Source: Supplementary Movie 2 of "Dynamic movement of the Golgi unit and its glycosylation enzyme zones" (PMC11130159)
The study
The authors use tag knock-in and super-resolution microscopy to examine how the Golgi and its glycosylation enzymes are arranged and behave in cultured cells. They call discs about 1-3 µm across, outlined by golgin proteins, Golgi 'units'.

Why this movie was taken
To watch the Golgi of a living cell after adding nocodazole, a drug that depolymerises microtubules. It shows a human Caco2 cell expressing mNeonGreen-golgin-84 (green), a golgin used to mark the rims of the units. It is a single-panel 3D reconstruction from spinning-disk super-resolution confocal stacks (SCLIM). The clock in the frames runs from 0 to 2 min 27 s (hours:minutes:seconds); playback is 15x real time. How long after drug addition the clock starts is not stated. One grid segment is 1.81 µm. The first frame carries title text; the view is enlarged and tilted by the last frame, so changes in apparent size or angle may come from the display. Any arrows were added by the authors.

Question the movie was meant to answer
What, if anything, happens to the shape and arrangement of the golgin-84-labelled Golgi after nocodazole is added?

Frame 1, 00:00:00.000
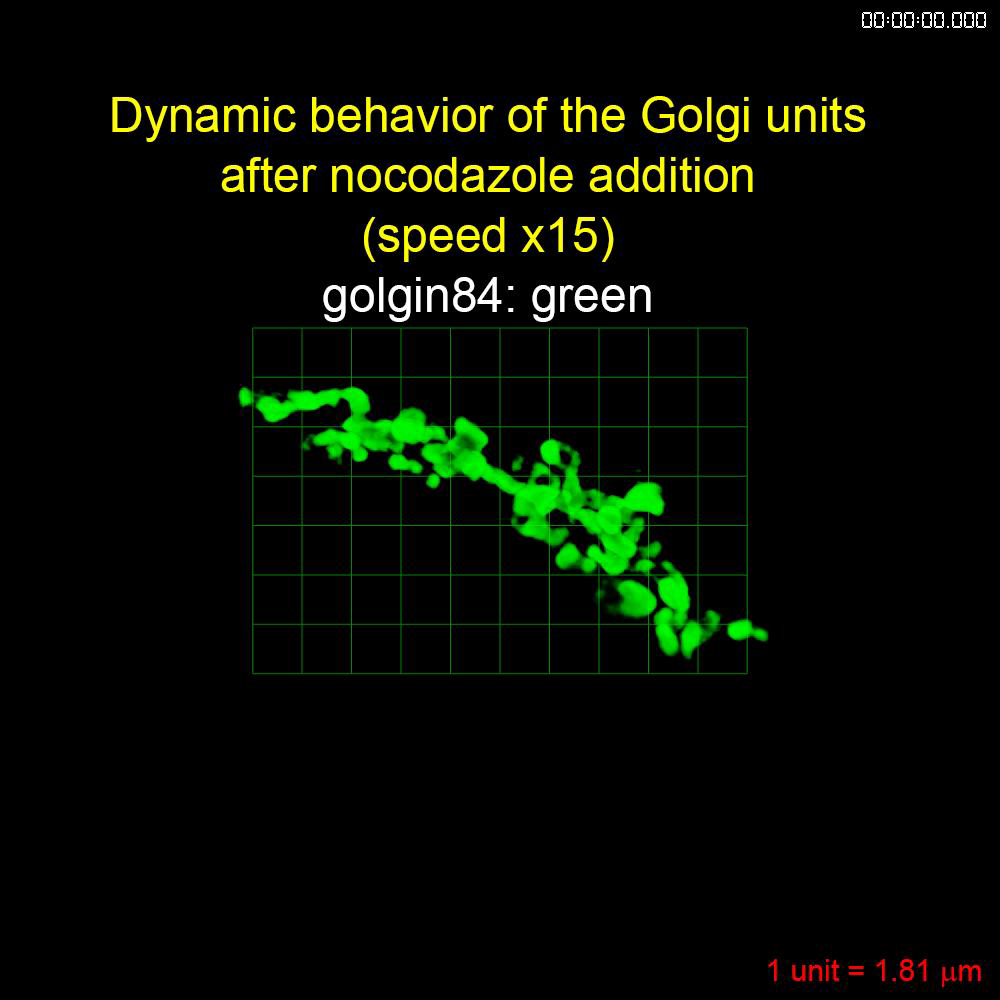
This Caco2 cell's Golgi still forms one elongated ribbon, so whatever nocodazole has done so far has not dispersed it. Golgin-84 is a membrane-anchored coiled-coil tether that, in other work, helps capture vesicles moving between cisternae and maintain the ribbon; here it marks the rims of the Golgi units rather than whole cisternae. In mammalian cells, dynein carries Golgi membranes along microtubules toward the centrosome or other organizing sites, while microtubules nucleated at the Golgi itself help stacks join laterally. Nocodazole removes those tracks, and over tens of minutes to hours Golgi typically turns into scattered ministacks, partly by scission and partly by regrowth at ER exit sites. The movie asks what the units do early on: whether they separate as preformed pieces, change shape or stay put.

Golgin-84 membranes extend roughly 20 µm, with a narrow bridge joining two denser clusters. Several loops and a hollow, cup-like body about 1–2 µm across fit unit rims seen at different tilts, though crowding makes individual units hard to assign. Toward one end the elements are more separate, and one lies apart. With no pre-drug frame, these gaps could be early fragmentation, normal ribbon discontinuity, or links lacking golgin-84.

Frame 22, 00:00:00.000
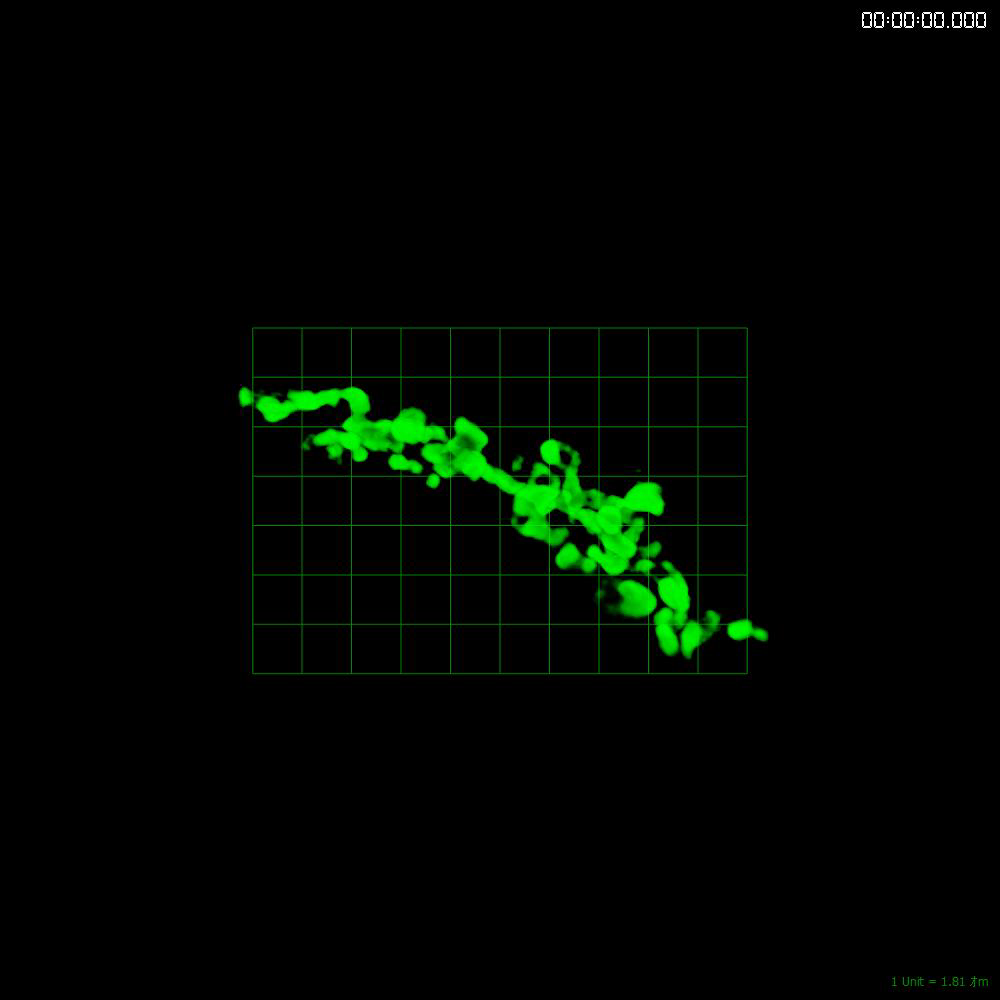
The Golgi has not had time to do anything here: the clock still reads zero, and the golgin-84 membranes are the same in every loop, bridge and gap. This is the same time point shown again, so it says nothing about whether the ribbon is stable in nocodazole.

It does fix the baseline for judging the drug's effect. If losing microtubules mainly frees existing units, the narrow bridge between the two clusters should thin or break and the already separate bodies should drift apart, each keeping its rim. If the units themselves depend on microtubules for their shape, the loops and the cup-like body should distort or collapse even where neighbours stay together. Both outcomes are still open.

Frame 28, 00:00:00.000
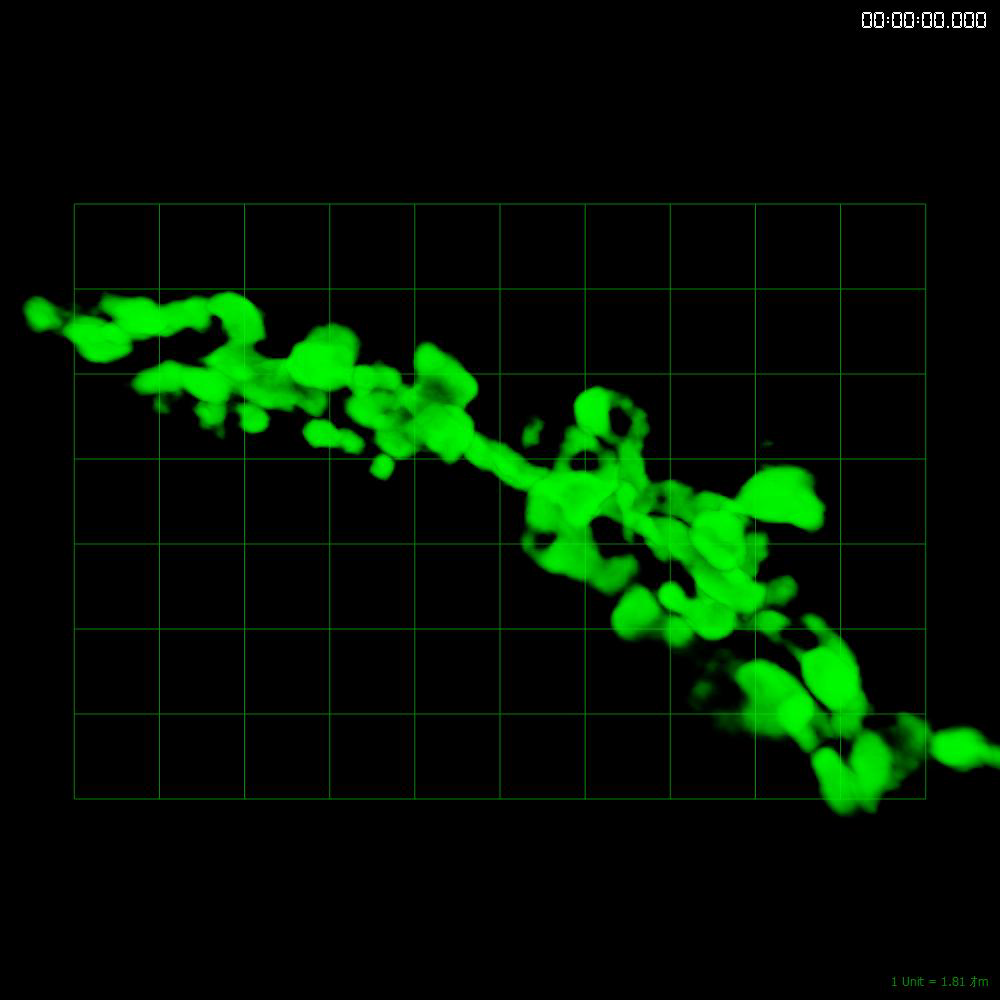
The Golgi is still at its starting point: the clock has not left zero, so the ribbon's growth across the view is magnification, and no nocodazole response can be read from it.

The closer view does sharpen the baseline. The golgin-84 bridge between the two main clusters is continuous, roughly 2 µm long and well under 1 µm wide. Since golgin-84 marks rims, the bridge could be a unit seen edge-on or a narrow membrane link between units; this marker alone cannot say which. Beyond it, a loop about 1.5 µm across encloses a dim centre, as expected for a unit rim with little golgin-84 inside.

At the looser end, the cup-like body, which looked separate before, now appears to meet its neighbours with no time elapsed. The gaps there therefore depend partly on viewing perspective, which weakens my earlier suggestion that they might be early fragmentation.

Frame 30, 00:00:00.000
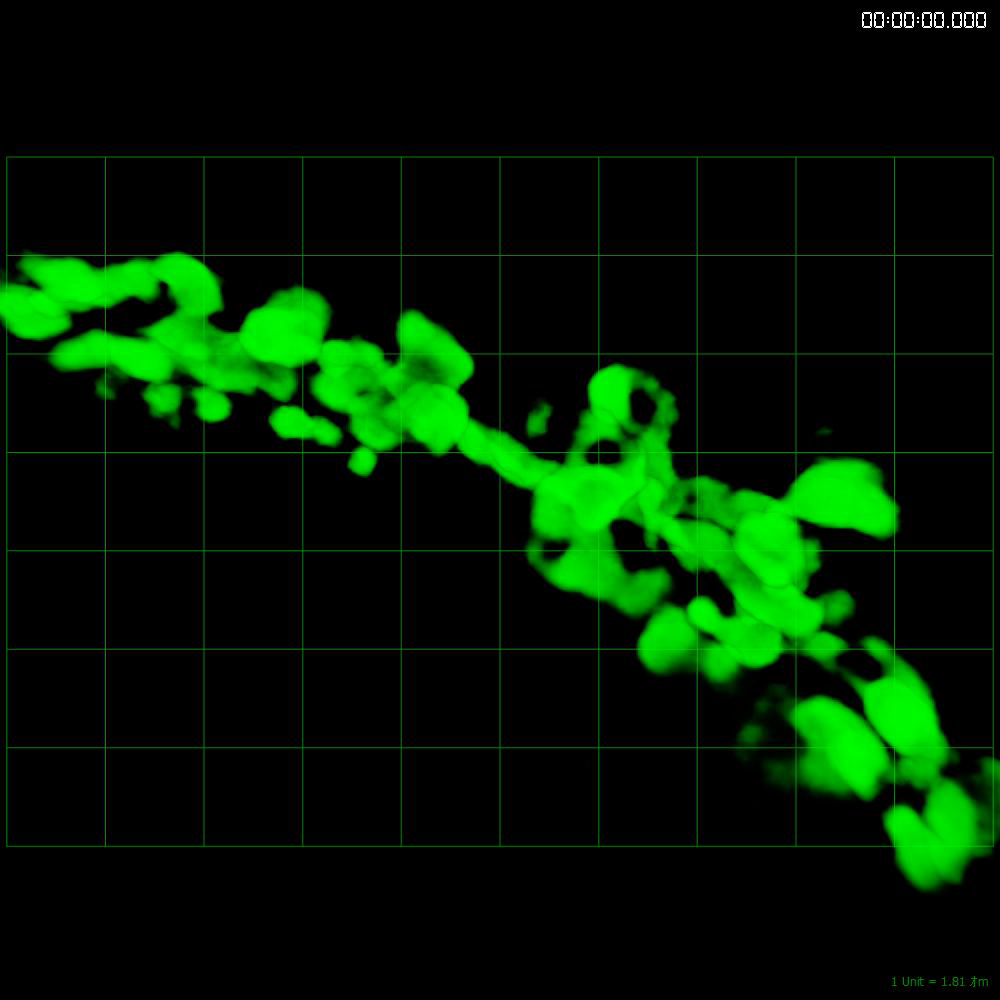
The Golgi still has no elapsed time in which to respond: the clock remains at zero, and the golgin-84 membranes keep the same loops, bridge and gaps. The bodies at the ribbon's two ends have only passed out of the enlarged view, so their absence is not loss or dispersal of Golgi membrane.

What the closer view adds is a set of small golgin-84 bodies, roughly 0.5 µm across, lying alongside the ribbon near the denser cluster before the bridge. They are smaller than the 1–3 µm units and could be small Golgi fragments, carrier clusters, or parts of units joined by membrane too dim to see. Because they are already present at time zero, similar bodies seen later cannot by themselves be counted as fragmentation during the recording; the useful evidence would be new ones separating from a unit, or these moving away or rejoining.

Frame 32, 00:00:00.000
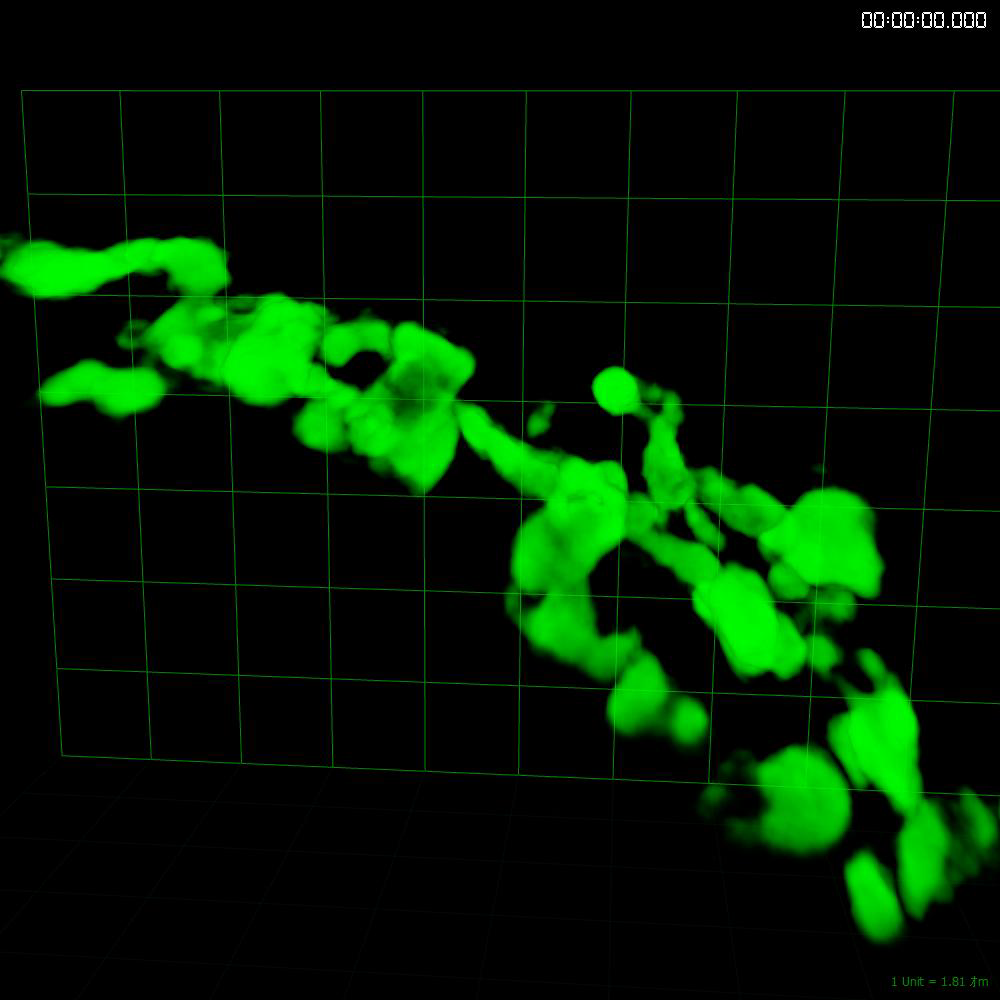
The Golgi has still had no time to respond, since the clock remains at zero: the ribbon seems to open up only because the view tilts. The tilt reveals its depth. Beyond the bridge, the crowded cluster resolves into at least two strands of golgin-84 membrane, one a curved arm, with a wide space between them. One apparent hole near the junction disappears, so it was probably formed by overlapping membranes rather than a single unit's rim.

The rounded body with one dim side, near the looser end, now shows a clear gap from its neighbour. I should correct my reasoning: a gap seen from any angle is a real break in detectable golgin-84, whereas contact can be overlap. These breaks still do not show fragmentation, because membrane lacking the marker could cross them. The small bodies beside the ribbon now line up with it, which is not rejoining.

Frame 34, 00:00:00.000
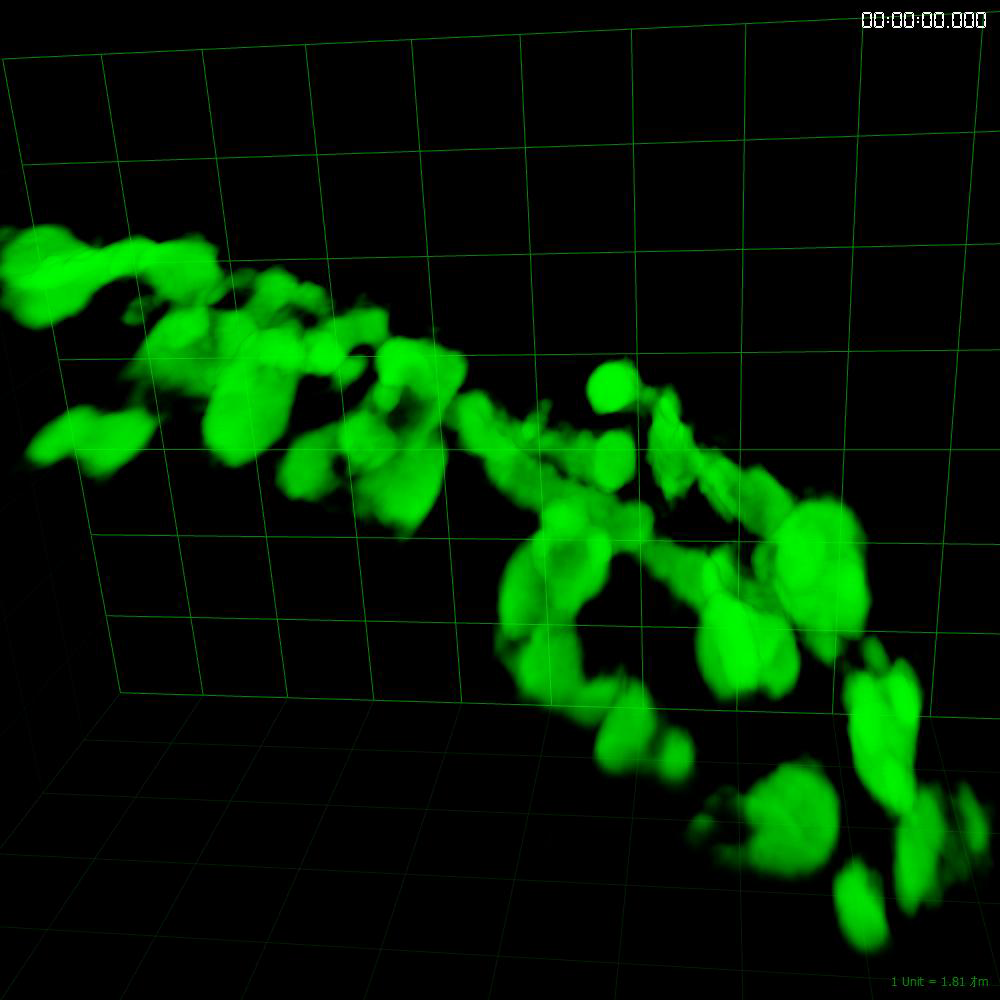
The Golgi still has no elapsed time in which to respond: the clock reads zero, and the golgin-84 membranes only shift against one another as the view keeps tilting. The new angle shows that the crowded cluster before the bridge is built from several bodies at different depths, including a rounded lobe roughly 2 µm long, within the size range of a unit. The compact ribbon therefore already had a modular arrangement when this recording began, although how much of that preceded the drug cannot be known.

The dim-centred body at the bridge's near end keeps its hollow through the tilt, which supports a real rim, whereas the neighbouring hole narrows and so depends partly on overlap. The loop beyond the bridge fares worse: from this angle it opens into a bright ball and a separate strand with little golgin-84 between them, so my reading of it as a unit rim about 1.5 µm across is weakened. My description of the bridge as one narrow link was also too simple: a side strand ending in a small rounded body, previously hidden by overlap, now appears beside it. That body has not budded off, and later breakage of one strand need not separate the clusters.

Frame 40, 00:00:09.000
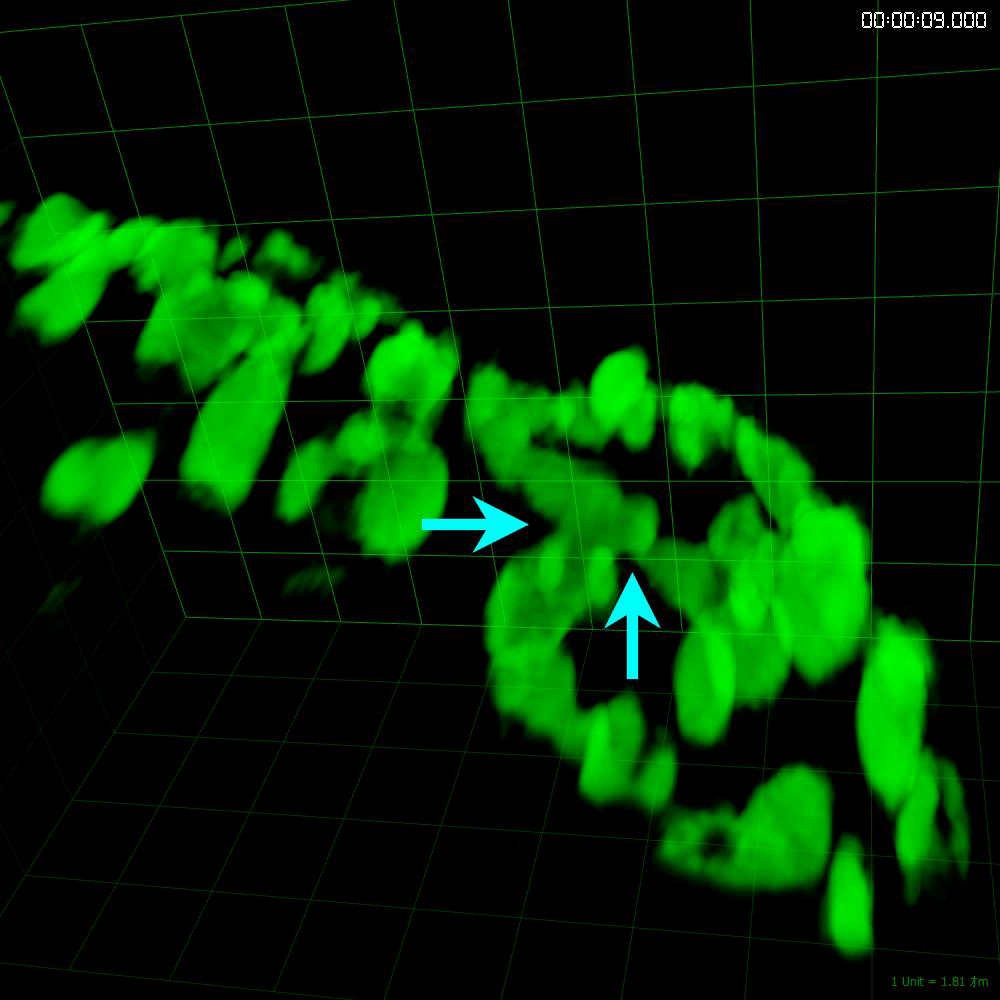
The Golgi now has real time to change, and within 9 s its links begin to remodel while the ribbon as a whole holds together. Much of the altered layout comes from the last of the tilt, but once the clock starts the view is fixed, so later changes are the membranes' own. Both junctions marked by the authors' arrows then weaken: the curved arm's broad contact with the bridge end is reduced to narrow prongs, and the strand leading to the large cluster narrows to a dim neck. Neither has separated.

This fits links giving way before units, since the arm and large bodies keep their general form. Tubular links could be stretched by shifting neighbours or thinned by scission. Loss of microtubule support is one possible reason, but normal Golgi dynamics would do the same, and golgin-84 could leave membrane that remains continuous.

Remodelling is not only loss: the dim side of the rounded body near the looser end gains more than twofold in golgin-84 signal and now encloses a small hole. A small oval beside it lengthens too. Marked membrane may have moved there, or these bodies may have tilted or shifted further into the imaged depth.

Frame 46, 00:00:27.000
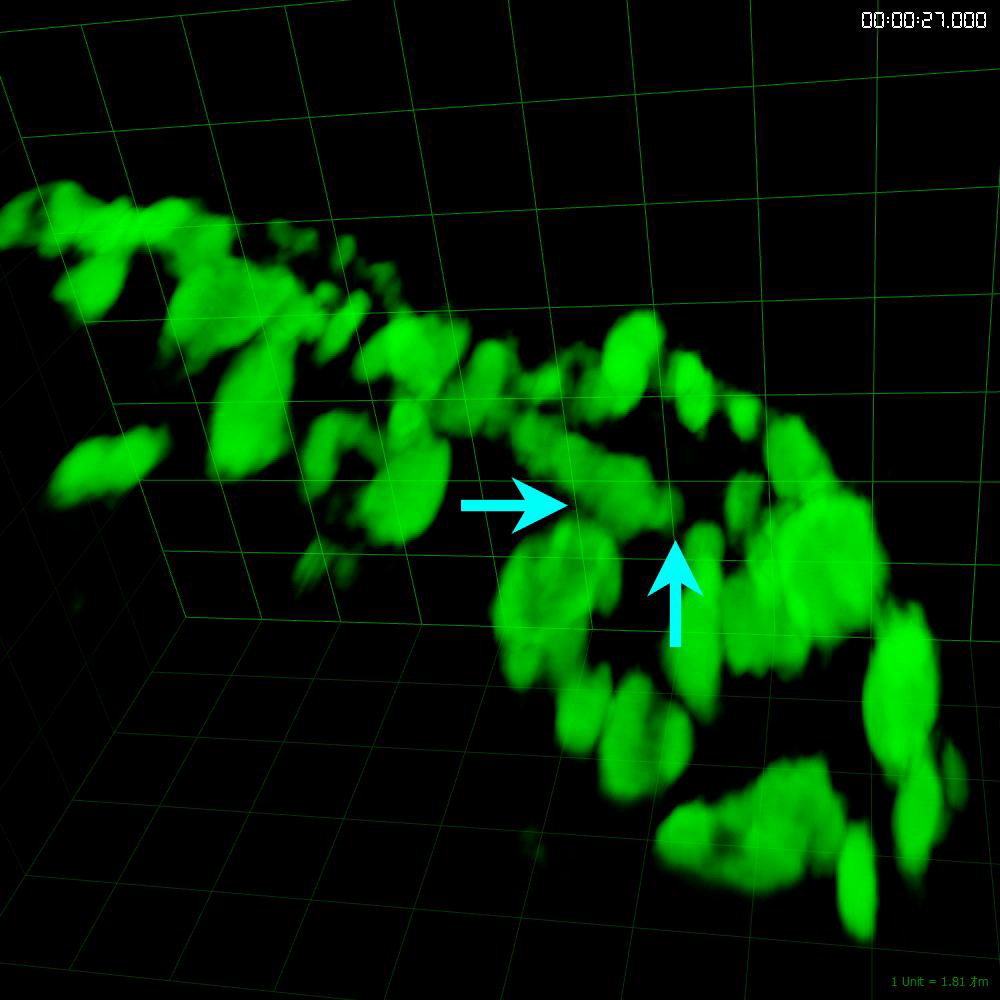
The Golgi is now coming apart at one of its links, although the break flickers before it opens. The strand to the large cluster first shows a narrow gap in golgin-84 at 15 s, comes back to near contact until 24 s, and parts clearly only at 27 s. Its stub meanwhile shortens and appears to join or overlap the elongated body below. The arm's contact with the bridge narrows more slowly and still touches at 27 s.

The curved arm becomes a compact oval about 2–3 µm long, separate from the smaller bodies at its far end, and the thin outer strand becomes more bead-like. Thinning, intermittent contact and then rounding fit scission or retraction of a narrow connection, or two surfaces brushing past each other. Loss of microtubule support could contribute, but nothing here reports it, and normal remodelling would look alike.

Not every gap widens: the body at the bridge's other end now meets its neighbour, though overlap could explain this. Near the looser end, the small hole stays open to 24 s and partly fills at 27 s. A single time point cannot say whether that is a lasting loss of the hollow or a flicker.

